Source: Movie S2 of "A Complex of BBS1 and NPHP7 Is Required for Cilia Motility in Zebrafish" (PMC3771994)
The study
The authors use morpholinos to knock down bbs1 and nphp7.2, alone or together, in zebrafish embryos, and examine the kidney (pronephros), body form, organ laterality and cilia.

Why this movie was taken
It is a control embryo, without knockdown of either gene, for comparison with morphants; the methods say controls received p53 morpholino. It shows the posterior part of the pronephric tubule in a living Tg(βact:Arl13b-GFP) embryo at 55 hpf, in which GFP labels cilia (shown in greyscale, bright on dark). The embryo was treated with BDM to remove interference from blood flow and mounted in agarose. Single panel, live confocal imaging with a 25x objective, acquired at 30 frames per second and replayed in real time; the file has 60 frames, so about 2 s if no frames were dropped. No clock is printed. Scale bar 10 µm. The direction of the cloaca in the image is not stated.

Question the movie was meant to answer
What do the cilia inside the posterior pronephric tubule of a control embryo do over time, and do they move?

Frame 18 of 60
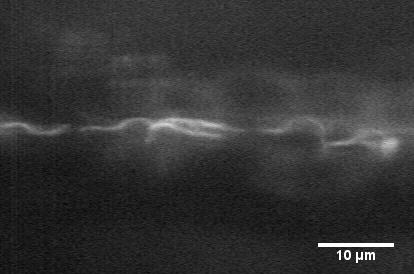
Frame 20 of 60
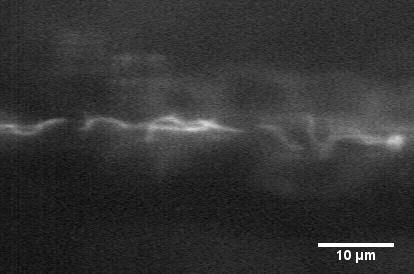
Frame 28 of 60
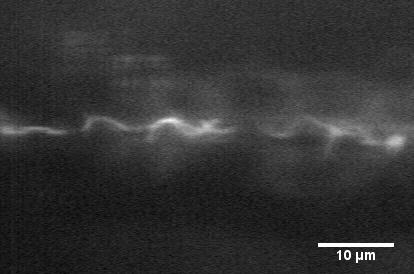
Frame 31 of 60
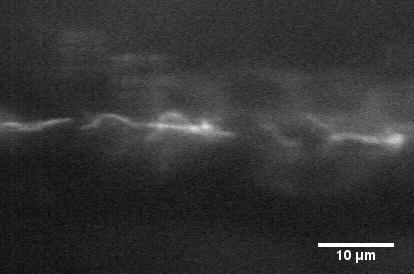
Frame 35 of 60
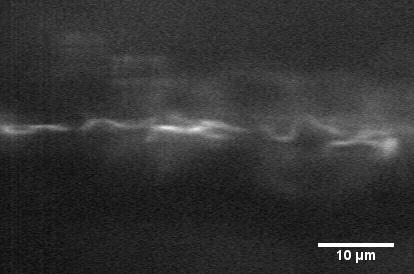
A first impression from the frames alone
If bends run from base to tip, this cilium's rate does not match the roughly 20 Hz reported for pronephric cilia. Seen: the end away from the knob stays nearly fixed. Crests appear next to it and are found nearer the knob in almost every interval, with returns every 3-4 frames. Arithmetic: this fits about 7-10 Hz toward the knob, 20-23 Hz away from it, or 37-40 Hz toward it. Only the away-from-knob option matches the reported rate, and it would require bends to run toward the fixed end. Inference: the cilium is slower or faster than expected, or bends run tip-to-base, or the fixed end is not the base. Strong reporter expression, BDM, temperature or a wrong frame rate could also contribute. The tension holds only if the anchoring and frame timing are right.

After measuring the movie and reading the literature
Kidney cilium filmed too slowly for its rate
In this one control fish, bends along a kidney cilium appear to leave its nearly fixed end about 7 times a second, but at 30 frames per second the film cannot show whether the real rate is about 7, 22 or 37 per second, nor which way the bends run.

The tests that would decide the question (faster filming, a basal-body marker, a no-BDM control and raw frame times) cannot be run on these files. What follows concerns one cilium in one control embryo.

Left of the bright central group, this cilium can be followed for about 10 µm. Its left end hardly moves (ridge SD 1.0 px) while the rest swings 3.2-3.6 px. Bends appear beside the quiet end and travel right in 57 of 59 frame pairs; 0 of 2000 shuffles matched. Crests restart every 3-7 frames, mean 4.15, less regular than the reader stated. The main apparent rate is 7.6 Hz, with only 31% of band power near it. The observation is confirmed.

At 30 frames per second, these pictures fit about 7 Hz rightward, 22-23 Hz leftward or 37 Hz rightward. The reader's conditional statement is correct; it does not show anything unusual.

The left end is probably the base: it is fixed and dips like the neighbouring foot, and the cloaca movies suggest downstream is right. This is inference. With a left base and normal bends, 7 or 37 Hz remain. Step scatter, 55% of the mean at 7 Hz but 10% at 37 Hz, leans weakly to the faster rate, and Kupffer's vesicle cilia reach 33.9-35.7 Hz. BDM or temperature could instead mean a slow beat, in which case this cilium is not aliased at all. A misread base would restore 22 Hz.

Apparent direction is a poor guide in these films. Among 26 regions in four movies, 20 had a direction beyond chance: 10 right, 10 left, both signs in every movie. One S19 cilium steps leftward in 59 of 59 pairs at 2.8-3 Hz. Different true rates sampled at 30 fps would produce this mixture, but so could overlap or differently oriented cilia, because bases were unmarked. The S19 cilium moves at both measured ends (7.8 and 5.2 px), so its base is not shown.

I attribute the tension to undersampling, at 0.85 that no unusual biology is needed; the cause is not proven. The source paper reports regular downstream beating, and in the passages read and Figure S9 there is no rate or sampling caveat. Figure 7 was not viewed; its legend describes no beating. The 20 Hz benchmark could not be verified. The practical lesson is a caution: this movie shows that the cilium moves, but not how fast or which way its bends run.

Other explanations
1. Fast, about 37 Hz base-to-tip (0.40). For: step scatter is 10% of the mean at 37 Hz, 16% at 22 Hz, 55% at 7 Hz; zebrafish Kupffer's vesicle cilia reach 33.9-35.7 Hz. Against: other organ and stage; scatter may come from tracking or uneven beating; BDM present.
2. Slow, about 7 Hz base-to-tip (0.35). For: direct reading, BDM, unknown temperature. Against: very uneven steps. No untreated comparison; BDM effect untested.
3. About 22 Hz, with the left end not the base or cilia merged (0.20). For: no base marker; near the recalled 20 Hz; two S1 regions at 7.0 and 9.1 Hz leftward would read 23 and 21 Hz rightward, though S1 region B is weak (42 of 59 steps) and 2 other S1 regions run right. Against: fixed left foot, amplitude rising away from it.
4. Real tip-to-base wave at about 22 Hz (within 'other', 0.05). Allowed by the arithmetic; nothing here favours it.
5. Wrong frame interval. No duplicates, but evenly dropped frames or a mis-stated rate cannot be excluded.

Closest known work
Nearest opened: PMC5383854 (passages): zebrafish Kupffer's vesicle filmed at 500 fps, 33.9 Hz wild type and 35.7 Hz with Arl13b overexpression. Same species and label protein; different organ and stage. It shows overexpression need not slow cilia.
PMC3771994 (opened): same movie, normal downstream beating, no rate found.
PMC6008050 (opened, passages): cites Kramer-Zucker 2005; no pronephric rate returned.
PMC11545745 (opened, passages): review; mentions foxj1a and beat frequency in obstructed tubules, no value returned.
PMC9364149 (opened, passages): ARL13b overexpression may affect cilia.
PMC10582032 and PMC8276265 (opened by keyword): no pronephric rate.
PMC2972951: requested by recalled id, not in the open collection.
The roughly 20 Hz value was not verified in anything I could open. Left as new: only that this movie's apparent rate and direction are ambiguous, which is ordinary sampling theory.

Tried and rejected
- Duplicate frames: none.
- Direction in 26 hand-drawn regions: 6 not significant, no multiple-test correction, overlapping cilia in many; used only as a split of signs.
- Left neighbour (x 0-66): 13.5 Hz peak near Nyquist, only 34 of 59 steps of one sign; unreliable. S19 B 45 of 59 and S1 B 42 of 59 are also weak.
- Main right-hand strand: 8.8 Hz, leftward, opposite to the other 4 regions.
- Scan-line delay: not attempted; the cilium lies along image rows and the line time is not stated.
- Harmonics: alias consistently, so cannot help (established knowledge).
- Literature searches for a pronephric rate, BDM effects and aliasing: nothing usable.

